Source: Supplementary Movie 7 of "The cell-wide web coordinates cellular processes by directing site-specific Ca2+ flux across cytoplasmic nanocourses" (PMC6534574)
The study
The authors image calcium signals in smooth muscle cells (myocytes) freshly isolated from rat pulmonary arteries, and test how calcium release from the sarcoplasmic reticulum, the internal calcium store, relates to what the cell does.

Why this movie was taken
It tests maurocalcine, a scorpion venom peptide that crosses membranes and selectively activates one type of store release channel, ryanodine receptor 1. One living cell is loaded with Fluo-4, a calcium indicator that is brighter when calcium is higher. It is a single confocal section, deconvolved and shown in pseudocolour for relative intensity (arbitrary units; dark blue low, through purple and orange, to yellow-white high). Maurocalcine (300 nM in the matching figure) is added outside the cell; the frame of addition is not given. Recordings were made at 22 °C at about 0.5 Hz, so frames are probably about 2 s apart, but no clock or scale bar is visible in the frames supplied. The nucleus is not marked in those frames.

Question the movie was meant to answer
Does the calcium signal change when maurocalcine is applied, in which parts of the cell, and does the cell's size or shape change?

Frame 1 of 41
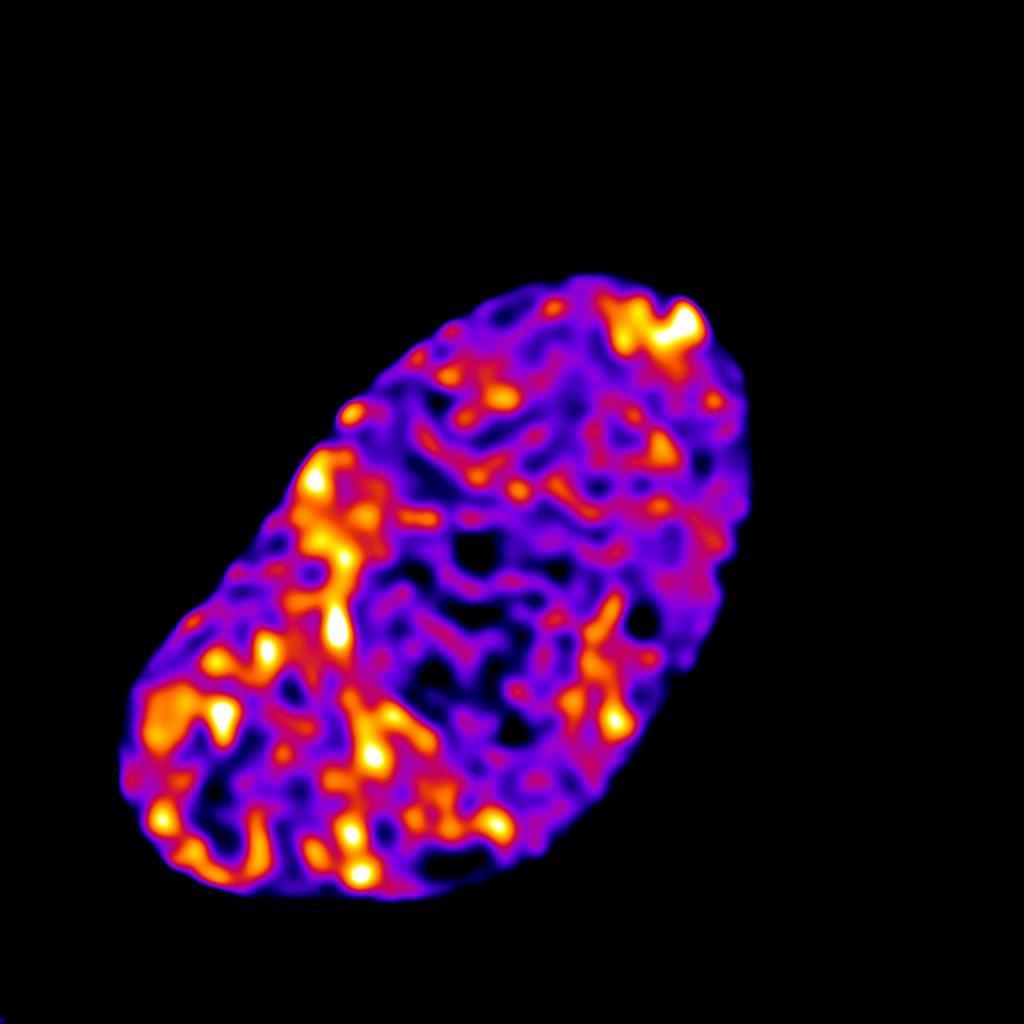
This is a single pulmonary artery myocyte, whose tone depends on where calcium rises as well as how much. Its sarcoplasmic reticulum (SR) is filled by SERCA pumps and emptied through ryanodine and IP3 receptors. In smooth muscle generally, calcium reaching the myofilaments activates calmodulin and myosin light-chain kinase and drives contraction, whereas release confined beneath the plasma membrane can open potassium channels or feed calcium extrusion, favouring relaxation. Maurocalcine should open only the ryanodine receptor 1 pool, so the test is where that calcium appears and whether the cell shortens, lengthens or holds its shape.

With no earlier frame, I take this as the starting state, probably before the peptide acts. Fluo-4 already reports an uneven landscape: strong foci form a branching band across the cell, with others along the margin and at both ends, while a broad interior region stays low with near-empty patches. The foci probably lie near SR release sites, though uneven dye, dye inside organelles or deconvolution could exaggerate them. The low region could include nucleus or organelles that exclude dye; it can't be assigned here. The cell is a stout ovoid with a slightly scalloped edge, which may reflect isolation or some existing contraction; only later frames can show whether its length changes.

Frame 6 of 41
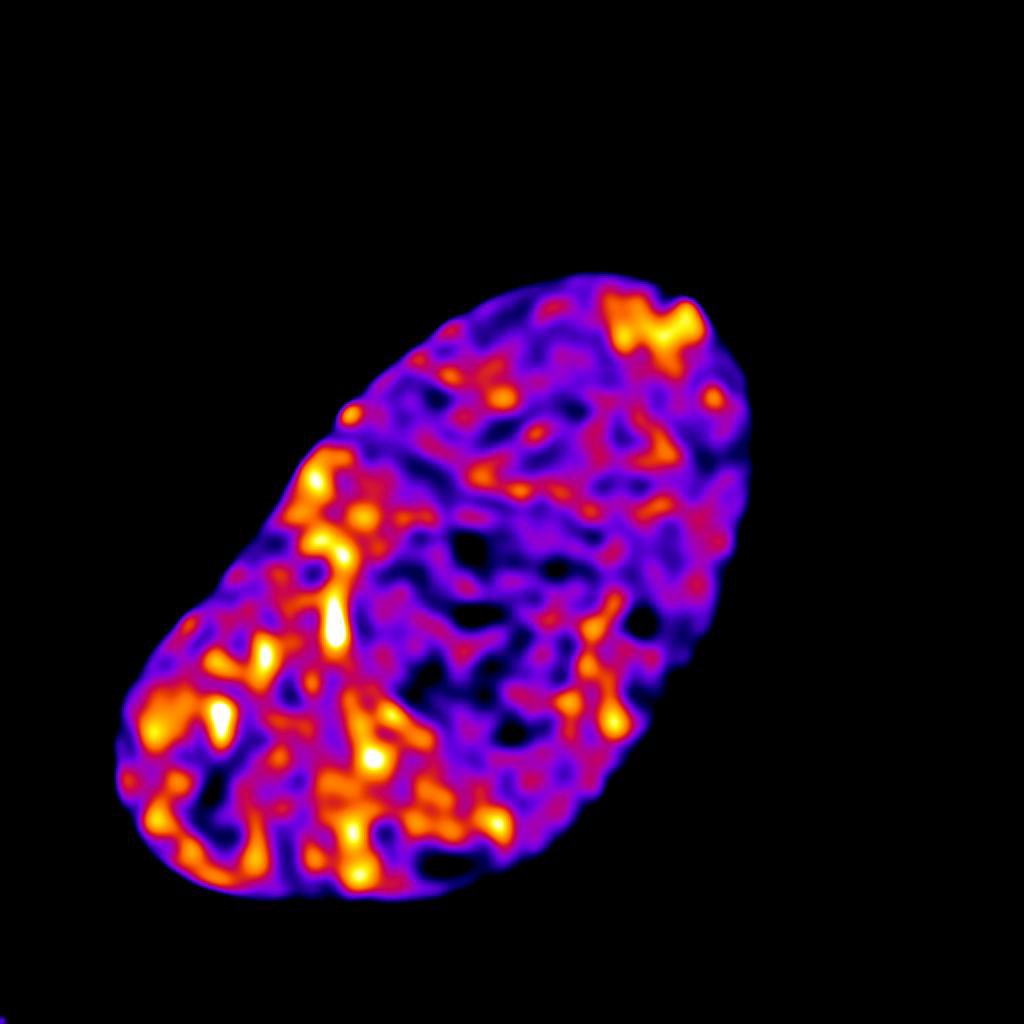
The myocyte is holding a steady state: over these five intervals, probably about 10 s, there is no sustained rise, no wave and no change in cell length or width. The foci in the branching band, along the margin and at both ends stay in place. Small patches in the larger half brighten slightly and fade again, and the focus at its far end is a little weaker, but this is within the flicker between frames.

That persistence refines my first reading. In smooth muscle generally, calcium sparks last only tens to hundreds of milliseconds, so these fixed foci are not single sparks, and sampling this slowly would miss most of those anyway. They more likely mark either nanodomains where SR leak is balanced by SERCA uptake and extrusion, or dye held in organelles; the movie so far can't separate these. Maurocalcine has probably not yet acted, so this serves as a provisional baseline, with no sign of contraction or relaxation.

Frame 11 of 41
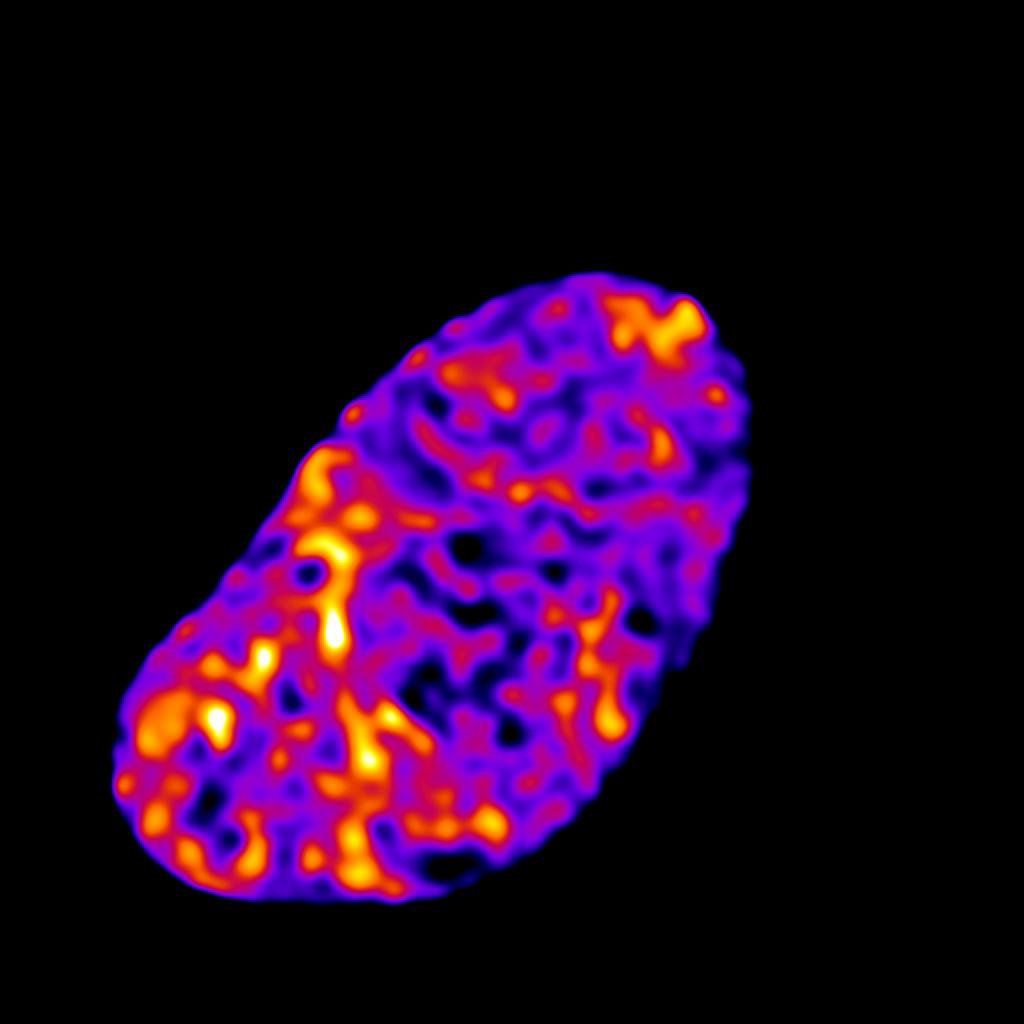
The myocyte's calcium is still at its resting balance, with no sustained rise, but the cell has begun to creep longer. It gains just under 1% in length from frame 7 on, and its broad half narrows by about as much. That is barely above the limit of detection, and slow movement through the section could do the same, so I only flag it. The branching band, the marginal foci and the patches at both ends keep their places. The thin strand across the larger half brightens and links up for one frame, then falls back by the next. A brief local release could do that, but at this sampling rate it can't be told from flicker.

The same sites have now lasted probably about 20 s, which fits SR leak and reuptake or dye held in organelles. Several of the strongest, including the one at the far end, are slowly fading, as dye bleaching or a falling local store would produce. In work on isolated RyR1, calcins hold the channel in long-lasting, partly open states (PMC10208580), so maurocalcine should probably give a lasting rise near RyR1-bearing SR rather than a one-frame flash. Either the peptide hasn't been added, or it hasn't yet produced a clear calcium effect.

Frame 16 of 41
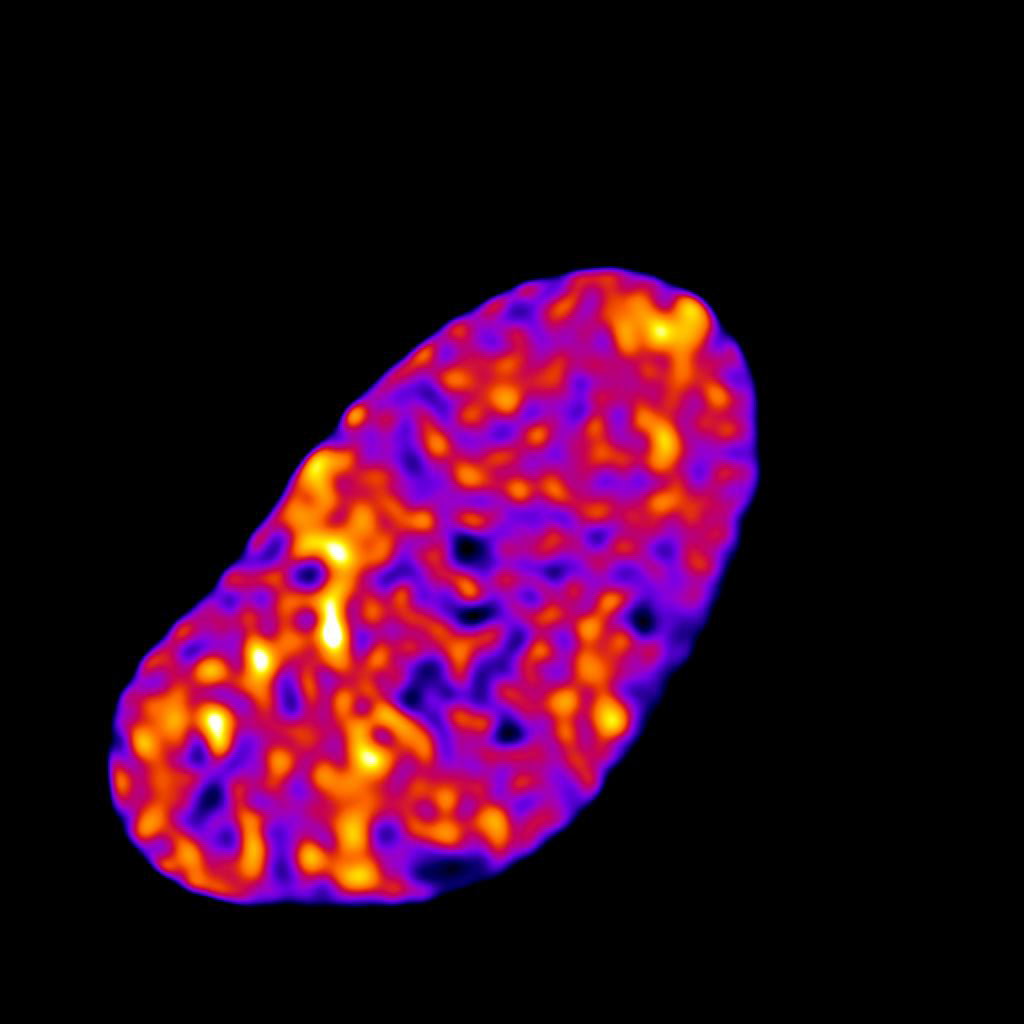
The myocyte's calcium signal has begun to rise across most of the cell, the first change to exceed the earlier flicker. Fluo-4 brightens unevenly from frame to frame, dips slightly at frame 14, then makes its clearest step at frame 16. The gain is most obvious in the previously dim larger half, with the margin brightening too, while the brightest foci change little or keep fading. No wavefront is visible, though a fast wave could pass between frames.

This could be the start of maurocalcine's action: the peptide enters, opens RyR1, and SR release outpaces SERCA uptake and extrusion. In these myocytes RyR1 is densest beneath the plasma membrane but also lies deeper (PMC7587525). The rise is broader than the local one I expected, so calcium may be spreading from many sites; only persistence will tell.

The cell has not shortened; it is lengthening. It gains about another 1.4%, and was already longer at frames 12 to 14, before the clear step in calcium. A brighter rim therefore can't explain all of it. Gradual relaxation would fit, but since the lengthening came first it can't simply follow from this rise; slow movement or tilt through the section remains possible.

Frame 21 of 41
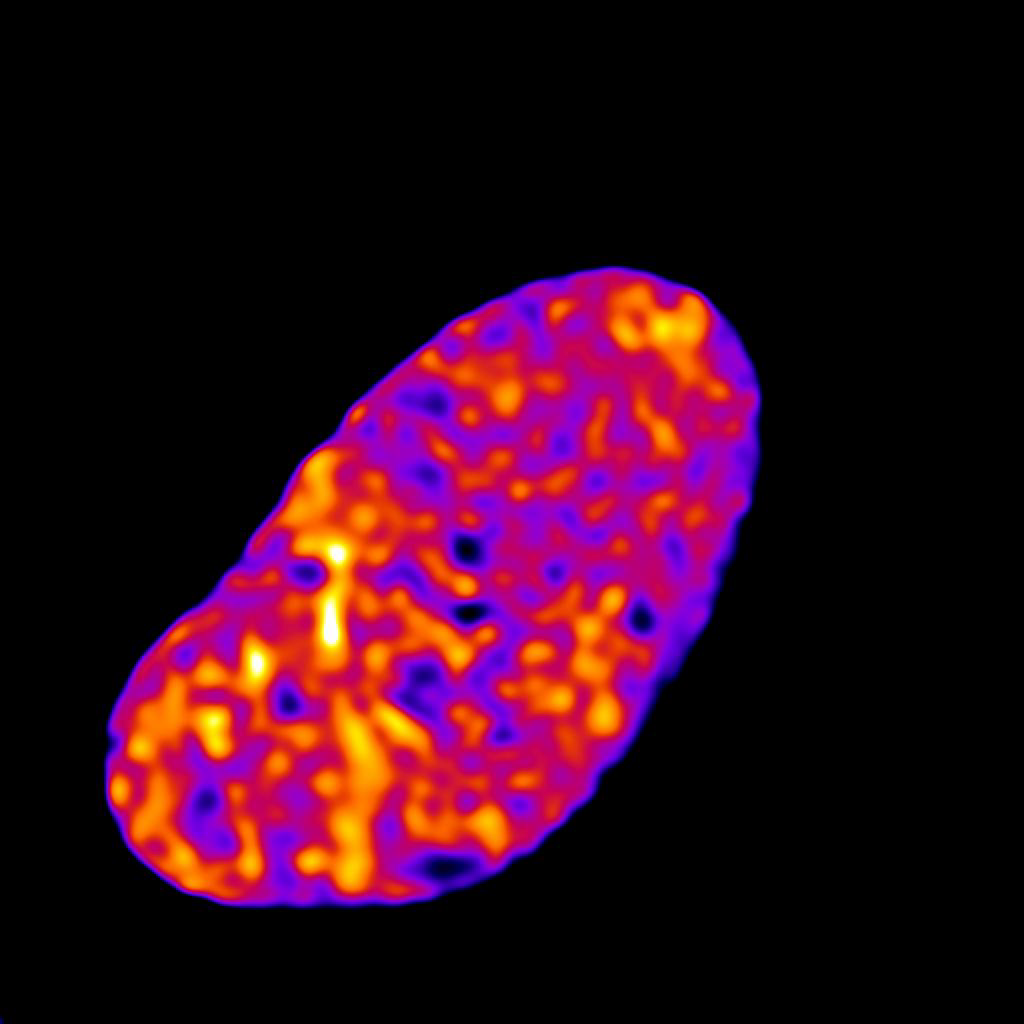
The myocyte's calcium is rising in an unsteady way while the cell keeps lengthening. Fluo-4 falls across most of the cell until frame 18, then recovers and at frame 20 exceeds frame 16, staying mostly high at frame 21. So the step I flagged at frame 16 was not itself sustained, and the rise is still provisional. Both halves gain by similar amounts; the larger half shows it best, because its interior gaps partly fill and short strands brighten between them. A few compact dark spots persist, probably structures that exclude dye, while the branching band keeps its place.

A dip and rebound over probably 10 s could mean that RyR1 release is outpacing SERCA uptake and extrusion only intermittently, as expected if maurocalcine were beginning to act. However, much of the cell dims and brightens nearly together, with no visible wavefront, so drift in illumination remains an alternative. Focus drift is less likely, because the fine structure stays equally sharp through dip and rebound.

The cell has not shortened. Both ends move outward, adding about 1% in length, roughly 3.5% since the start, while the broad half narrows slightly. The length does not fall back when the signal dips at frame 18, so this is not just a brighter rim; it fits slow relaxation.

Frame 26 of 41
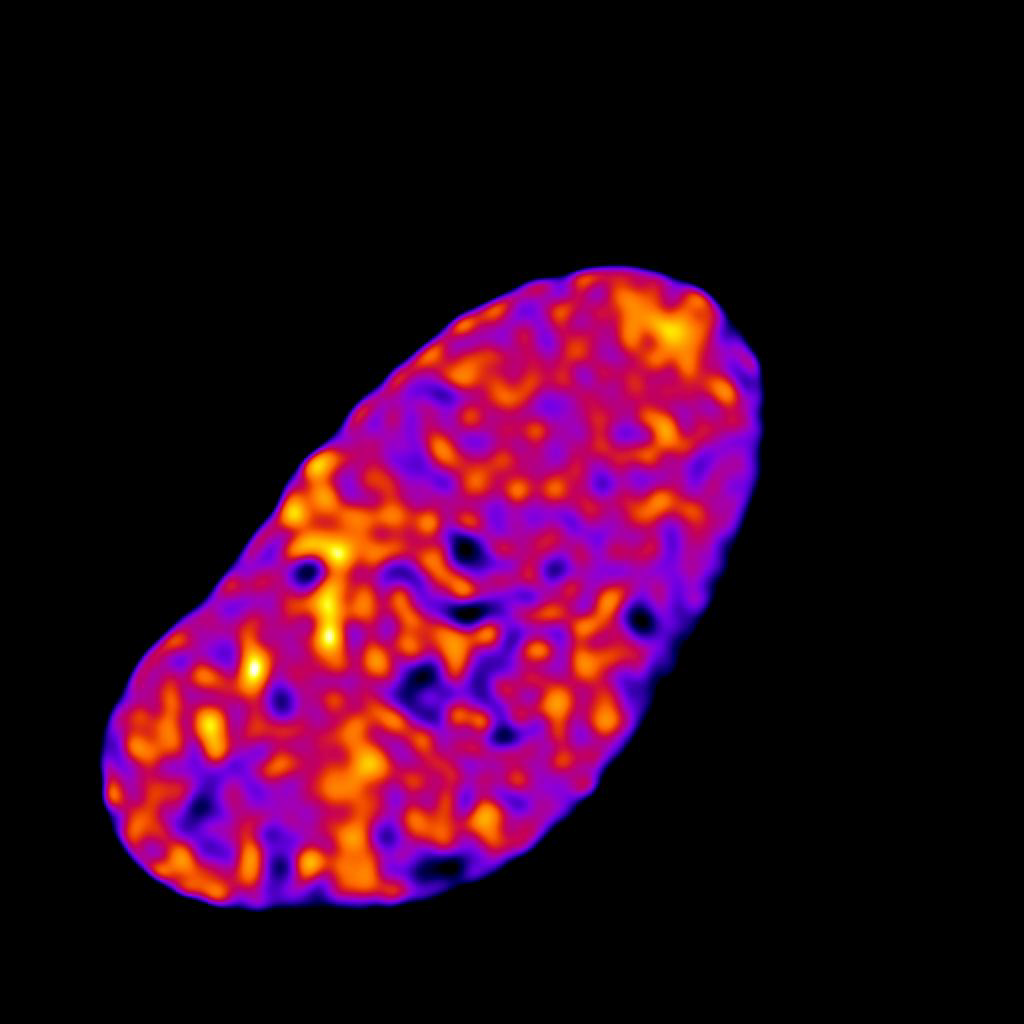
The myocyte has not built on its calcium rise, yet it continues to lengthen. Fluo-4 slips back at frame 22 and fluctuates without climbing, ending at frame 26 slightly below frame 21. The central gaps that had partly filled reopen, and the margin along the larger half's outer flank dims. That half still holds an intermediate signal rather than the mostly near-empty interior of the start, so part of the gain persists. One focus in the lower branch of the band flares at frame 23 and is gone by the next, too brief to count as a lasting response.

If maurocalcine is acting, SERCA uptake and extrusion are probably keeping pace with RyR1 leak, leaving a modest elevation rather than a runaway release.

The cell has not contracted. Both ends again lie farther out, adding about 1% for a total near 4.5%, now despite a weaker signal, so a brighter rim can't be the cause. Sideways drift is also excluded, because the ends move in opposite directions while the broad half narrows by about 4% overall. Slow relaxation fits this shape change better than swelling; tilt or movement through the section remains possible.

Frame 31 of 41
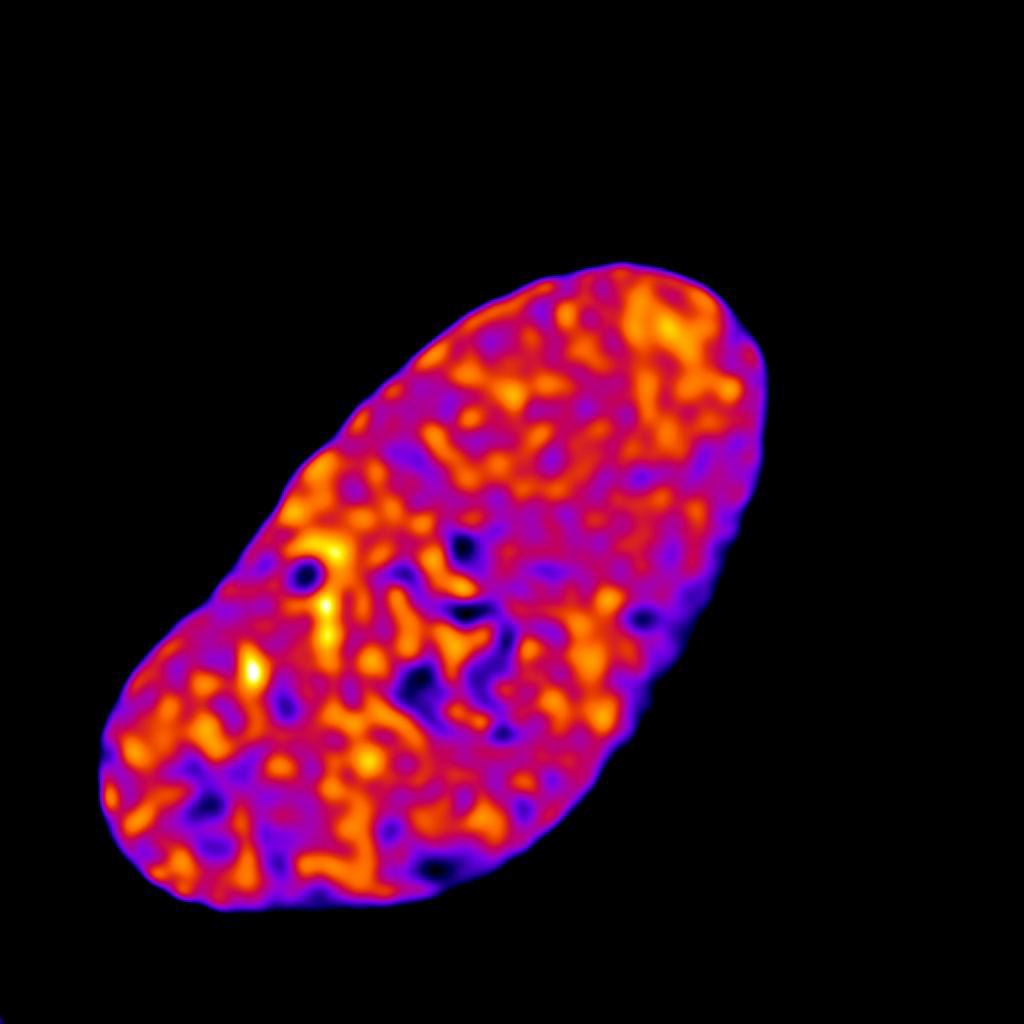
The myocyte's calcium is climbing again, and this time the gain holds for several frames. Fluo-4 dips at frame 27, recovers by frame 29 and stays raised through frame 31, mainly in the larger half, where strands near the far end brighten and join. The branching band gains little, and the central gaps and outer flank stay dark. Such an uneven rise argues against a uniform illumination change, though tilt could still contribute.

If maurocalcine is acting, RyR1 leak is probably outpacing SERCA uptake mainly in this half, suggesting regional release rather than a cell-wide wave.

The cell still does not contract. It adds a little over 1% in length, close to 6% since the start, while its broad half has narrowed by about 5%. Foci and dark spots inside the cell have also moved apart along its long axis by nearly as much, so the cell body itself is stretching out, not merely its visible edge. Elongation has been steady while calcium rose and fell, so it doesn't track each calcium swing. It would fit release coupled to relaxation, perhaps through potassium channels or extrusion, but neither is visible here. Narrowing argues against simple swelling.

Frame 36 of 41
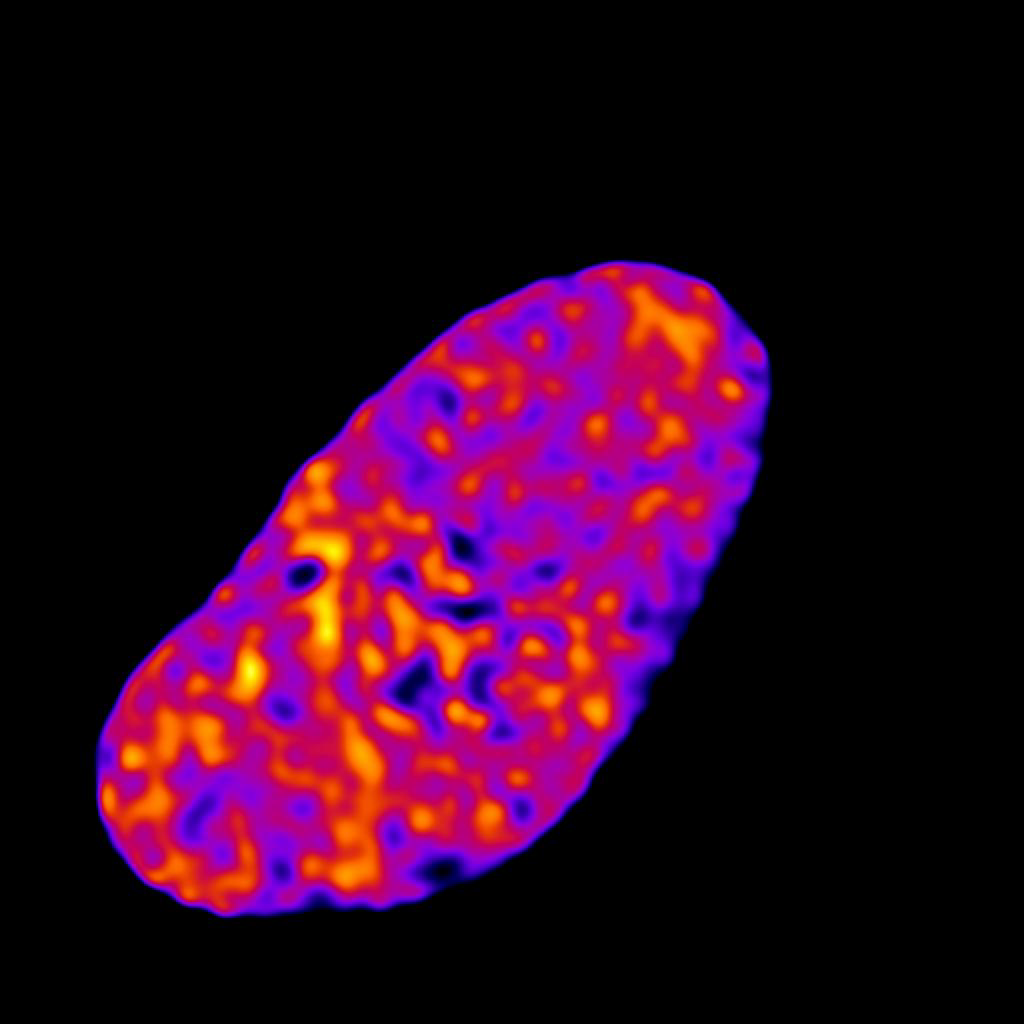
The myocyte loses most of its latest calcium gain while it continues to lengthen. Fluo-4 peaks around frame 32, drops abruptly in the larger half by frame 33, then dims in the smaller half by frame 34 and stays lower. The branching band and the foci beside the central gaps persist. So the regional rise held through frame 31 was another transient, although the larger half stays brighter than it began. SERCA uptake and extrusion may have overtaken SR release, or the local store may have run down; the uneven loss argues against uniform dimming.

Both ends again lie slightly farther apart, another 1% for a total near 7%, with no contraction. Because the cell extends as the signal falls, a brighter rim can't explain it. Slow relaxation fits, since in smooth muscle myosin dephosphorylation and lengthening can lag calcium, and falling bulk calcium would favour both. The broad half keeps narrowing and the outlined area hardly changes, so swelling or flattening is unlikely. Nothing here ties the lengthening specifically to RyR1.

